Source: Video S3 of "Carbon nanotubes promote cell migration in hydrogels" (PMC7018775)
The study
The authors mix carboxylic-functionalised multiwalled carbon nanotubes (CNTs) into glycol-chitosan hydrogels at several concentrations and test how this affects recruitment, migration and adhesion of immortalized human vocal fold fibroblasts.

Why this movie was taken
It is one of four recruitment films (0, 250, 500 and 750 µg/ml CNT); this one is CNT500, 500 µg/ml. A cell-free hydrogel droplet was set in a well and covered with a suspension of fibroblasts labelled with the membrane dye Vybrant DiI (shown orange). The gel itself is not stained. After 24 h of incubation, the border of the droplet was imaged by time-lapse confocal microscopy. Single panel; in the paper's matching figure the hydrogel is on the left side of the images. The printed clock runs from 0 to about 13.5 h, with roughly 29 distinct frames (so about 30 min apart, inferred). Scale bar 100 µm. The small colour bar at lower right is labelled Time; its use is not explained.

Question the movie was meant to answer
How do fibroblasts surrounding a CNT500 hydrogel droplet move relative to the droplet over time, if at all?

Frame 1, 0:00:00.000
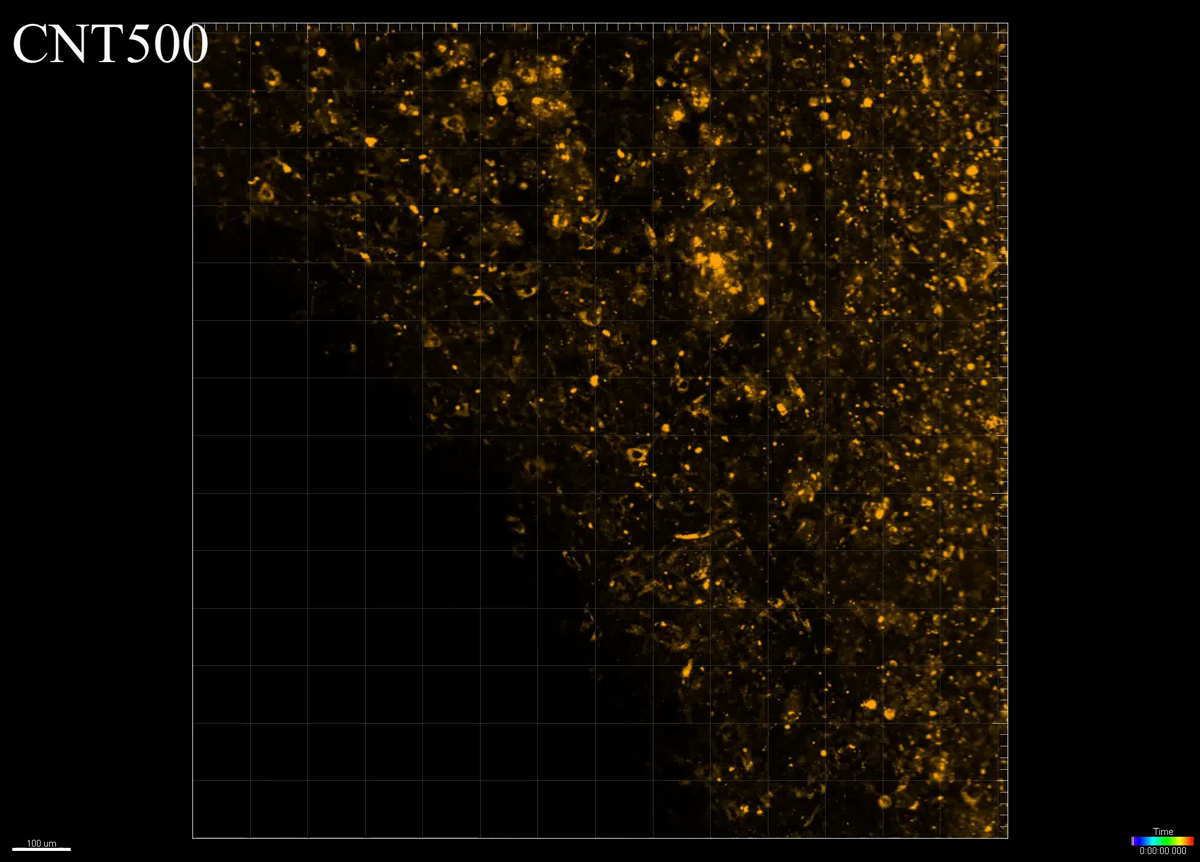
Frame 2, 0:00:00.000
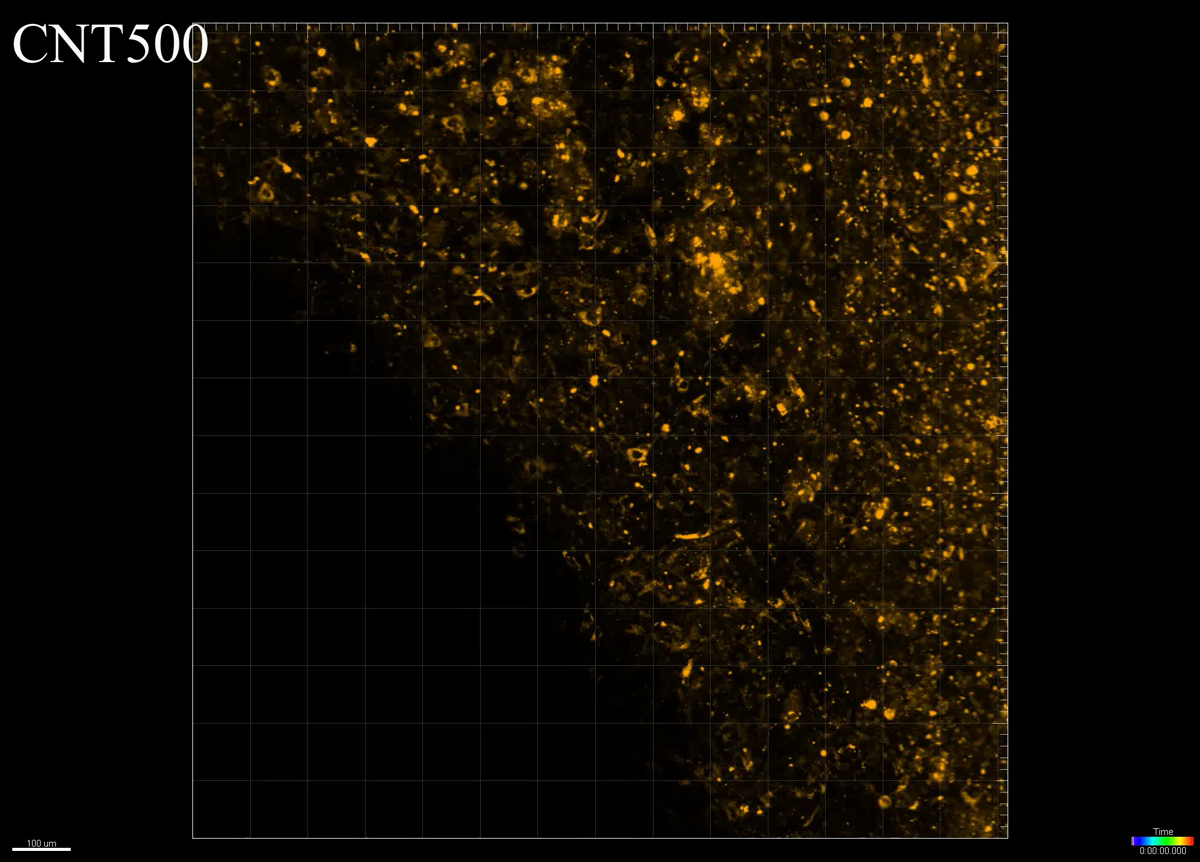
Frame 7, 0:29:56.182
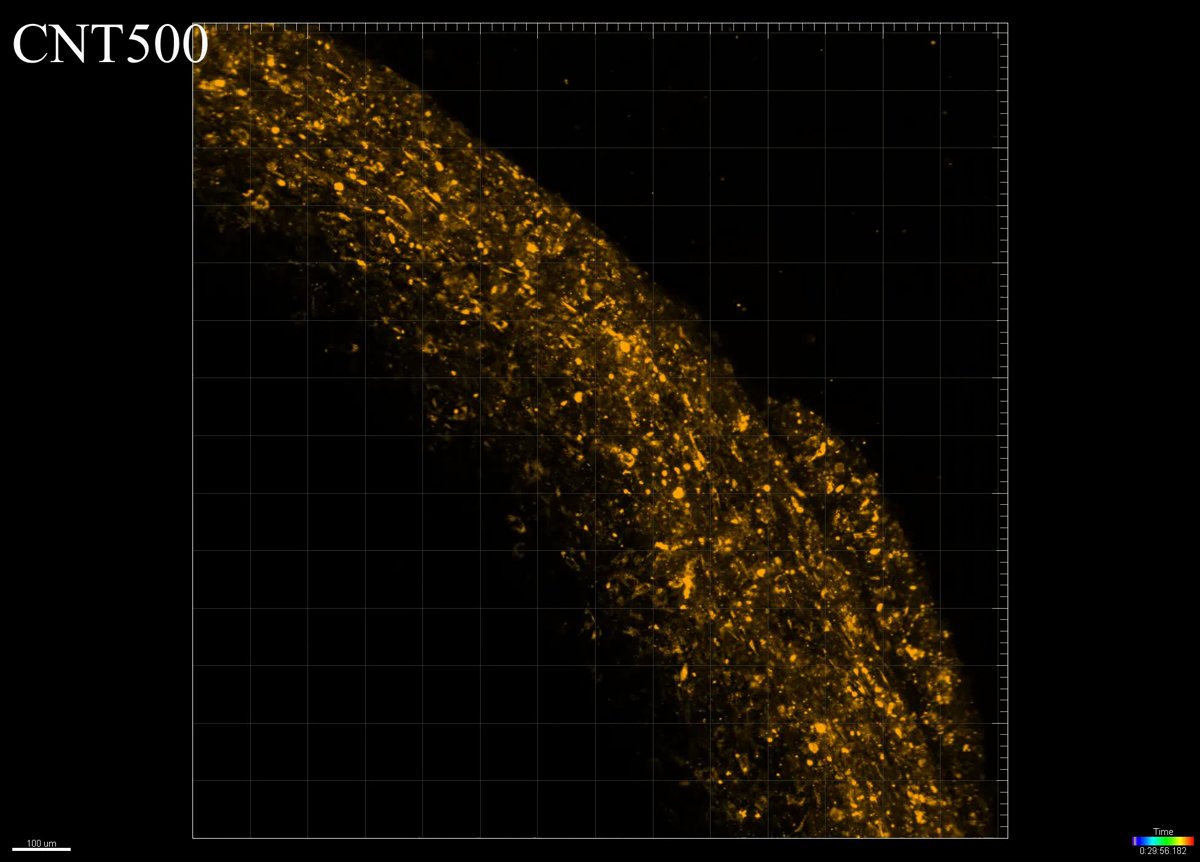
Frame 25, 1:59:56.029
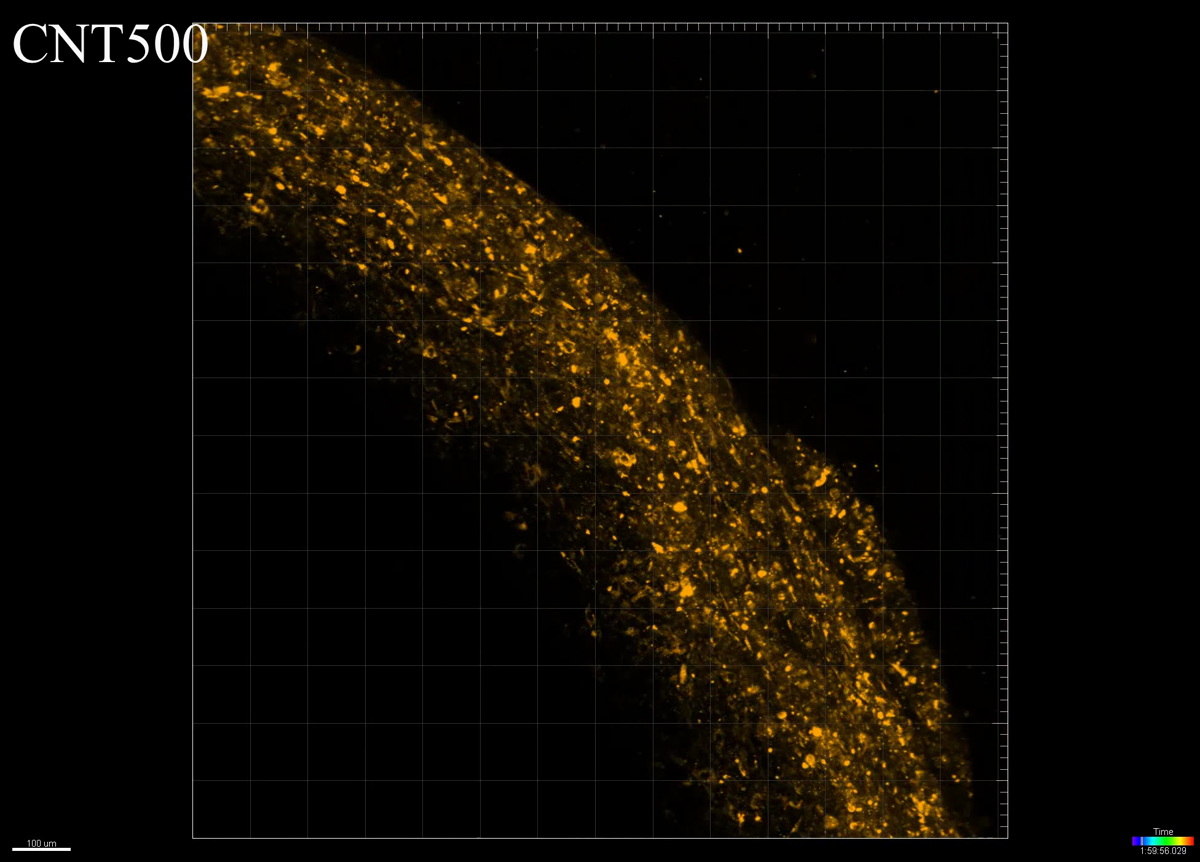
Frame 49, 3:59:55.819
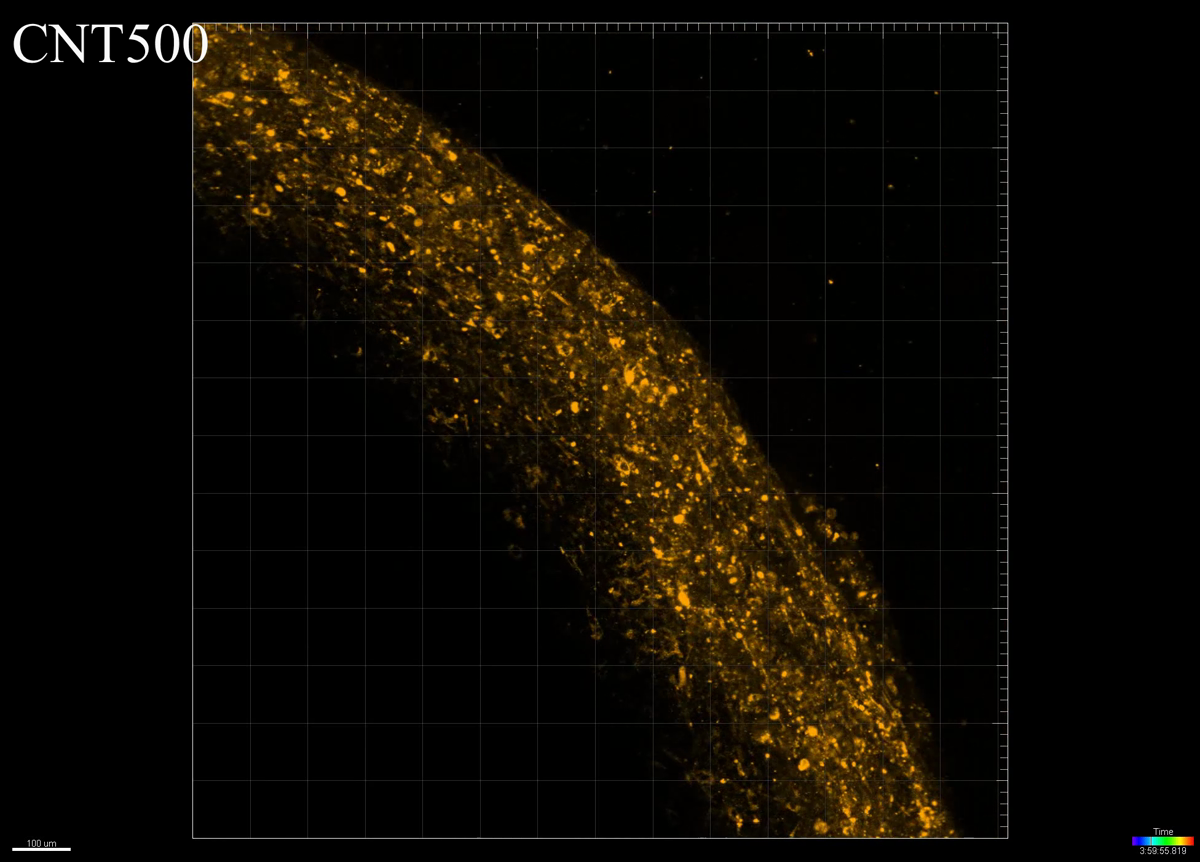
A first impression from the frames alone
A spread fibroblast layer detaches and recoils as one sheet within one frame interval. Frames: between 0:00 and 0:30 hundreds of micrometres of well are vacated. The bright clump moves about 200 µm toward the presumed droplet, landmarks on the inner front hardly move, and only sparse puncta remain. Knowledge: single-cell crawling is far slower, while prestressed fibroblast layers can peel within minutes. Inference: stored tension and cell cohesion exceeded adhesion to the well. My notes record the same collapse in the sister films, including the nanotube-free one, so a shared trigger is likely. If so, most of the apparent recruitment is a one-off mechanical event that precedes any slower nanotube effect.

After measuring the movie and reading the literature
Cell layer snaps back toward gel within 30 minutes
In 4 of 4 films of fibroblasts around a hydrogel drop, including the one without nanotubes, the cell layer disappears from the well floor and is found packed in a dense band at the gel edge between the first two time points, which fits a layer peeling and retracting better than cells crawling in one by one.

What drove this event cannot be tested with these films: nothing was imaged inside the 30 minutes, and there is no inhibitor, coated well or gel-free well. What happened can be measured.

Fibroblasts were seeded over a gel drop in an uncoated well, left for a day, then filmed at the drop's border. At 0:00 cells cover the floor to the field edge. At 0:30 they form a dense, smooth-edged band against the gel and the floor is almost bare. In the main film 0.477 mm2 is vacated in this interval and 0.200 mm2 in the next 13 h. The picture changes about three times more than at any later step.

The same happens in the same interval in 4 of 4 films, including the nanotube-free one. It accounts for 98% of the vacated area in the control, 70% and 67% in CNT500 and CNT750, but 45% in CNT250, so 'most of the recruitment' holds for 3 of 4. One film per condition allows no dose claim, but nanotubes are not required.

This is one field seen twice: within 100 um of the gel-side edge, 78 of 84 sectors match across the four films, with small displacements that grow outward. Farther out the evidence turns. Beyond 200 um in the main film only 3 of 24 sectors match, near chance, although the same method recovers an artificial smooth compression in at least 12 of 24. The outer layer therefore did not shrink like a flat elastic sheet. Folding, rolling, piling up or break-up must have scrambled it. Intensity also speaks for a less simple event: 0.98 in main, but 0.65 in the control and 1.21-1.31 in the others.

I still favour detachment and retraction of a connected layer (about 0.75), because inner cells stay, the outer edge is smooth, few cells remain, and the retreat of roughly 11 um/min is too fast for crawling. Stored tension as driver is inferred (about 0.6). Flow, handling, temperature and the first laser scan remain open as triggers, and flow also as driver.

The behaviour is known: dense fibroblast layers peel spontaneously or after shaking within minutes (PMC13274700), and released sheets finish most shrinking by about 30 min (PMC3724772). The paper's Fig. 1b shows before and after, but its text calls it movement toward the gel, and Fig. 1c rises only about 6-13 um in the first hours. The largest movement is thus missing from the plot.

So: a real, repeated event; a mechanical reading that is favoured but partly untested; a new case of a familiar behaviour, and a caution for this assay.

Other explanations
1. Different field or focal plane (<5%). Against: the gel-side 100 um matches in 78 of 84 sectors over four films. For: depth range not stated, so some outer material could be out of range. Free-side puncta persist but are few (main 2 of 5, then 3 of 6, 4 of 6, 5 of 7, 3 of 6 within 4 px; CNT250 and CNT750 0 of 3 in some intervals), a weak focus check.
2. Individual crawling, the paper's reading (<5% for the first interval). Against: distance and simultaneity; gel-side gain only 0.02-0.07 mm2. It may explain the later creep.
3. Gel shrinkage dragging cells (<5%). Against: inner edge moves 4-23 um, outer edge by hundreds.
4. Flow or handling sweeping a loosened layer inward (about 20% as driver; also possible as trigger). For: outer cells are scrambled. Against: retraction is toward the gel in 4 of 4 differently oriented films and sideways shift of matched inner sectors is 0-3 um.
5. Damage by the first laser scan (about 15%, as trigger). Neither tested nor excluded; later scans cause no comparable change.

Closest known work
Nearest: PMC13274700 (opened at passages). Same: dense fibroblast layers peel spontaneously from the edges, triggered by shaking or medium change, over 5-25 min, with very few cells left and strong loss of area. Differs: NIH-3T3 on poly-D-lysine-treated patterned PDMS, 2-4 days, usually freed by scalpel, no gel holding one margin and no recruitment assay.

PMC3724772 (opened at passages): human fibroblast sheet contraction almost over by about 30 min, to 4.9% of dish area; released on purpose from a thermoresponsive dish.

PMC4631890 (opened at passages): hepatocyte/fibroblast sheets often self-detach; different dish and co-culture.

Not opened, seen only in search results: PMC11285874, PMC8786814.

Left as new: only that this happens in a gel-drop recruitment assay and is not in its displacement plot.

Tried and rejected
Cartesian matching was ambiguous in the packed region; a first polar run returned nothing and was redone, with patch hits falling to 0 of 39 at 250-350 um in main. Compression-constrained displacements beyond 200 um in main (90-300 um) are extrapolations and are not claimed. Synthetic control added: it showed the method could have found a smooth compression there, so the idea of a simple intact in-plane recoil is dropped. Footprints: floor texture at 0:30 does not follow the 0:00 cells (r = 0.04 main, 0.03 control, 0.29 CNT250, 0.12 CNT750); texture stability to the end is 0.48, 0.92, -0.10, 0.62, so it supports constant focus only in some films. 'Most of the recruitment' does not hold for CNT250 (45%). The clump and a CNT750 spindle are by-eye matches only.

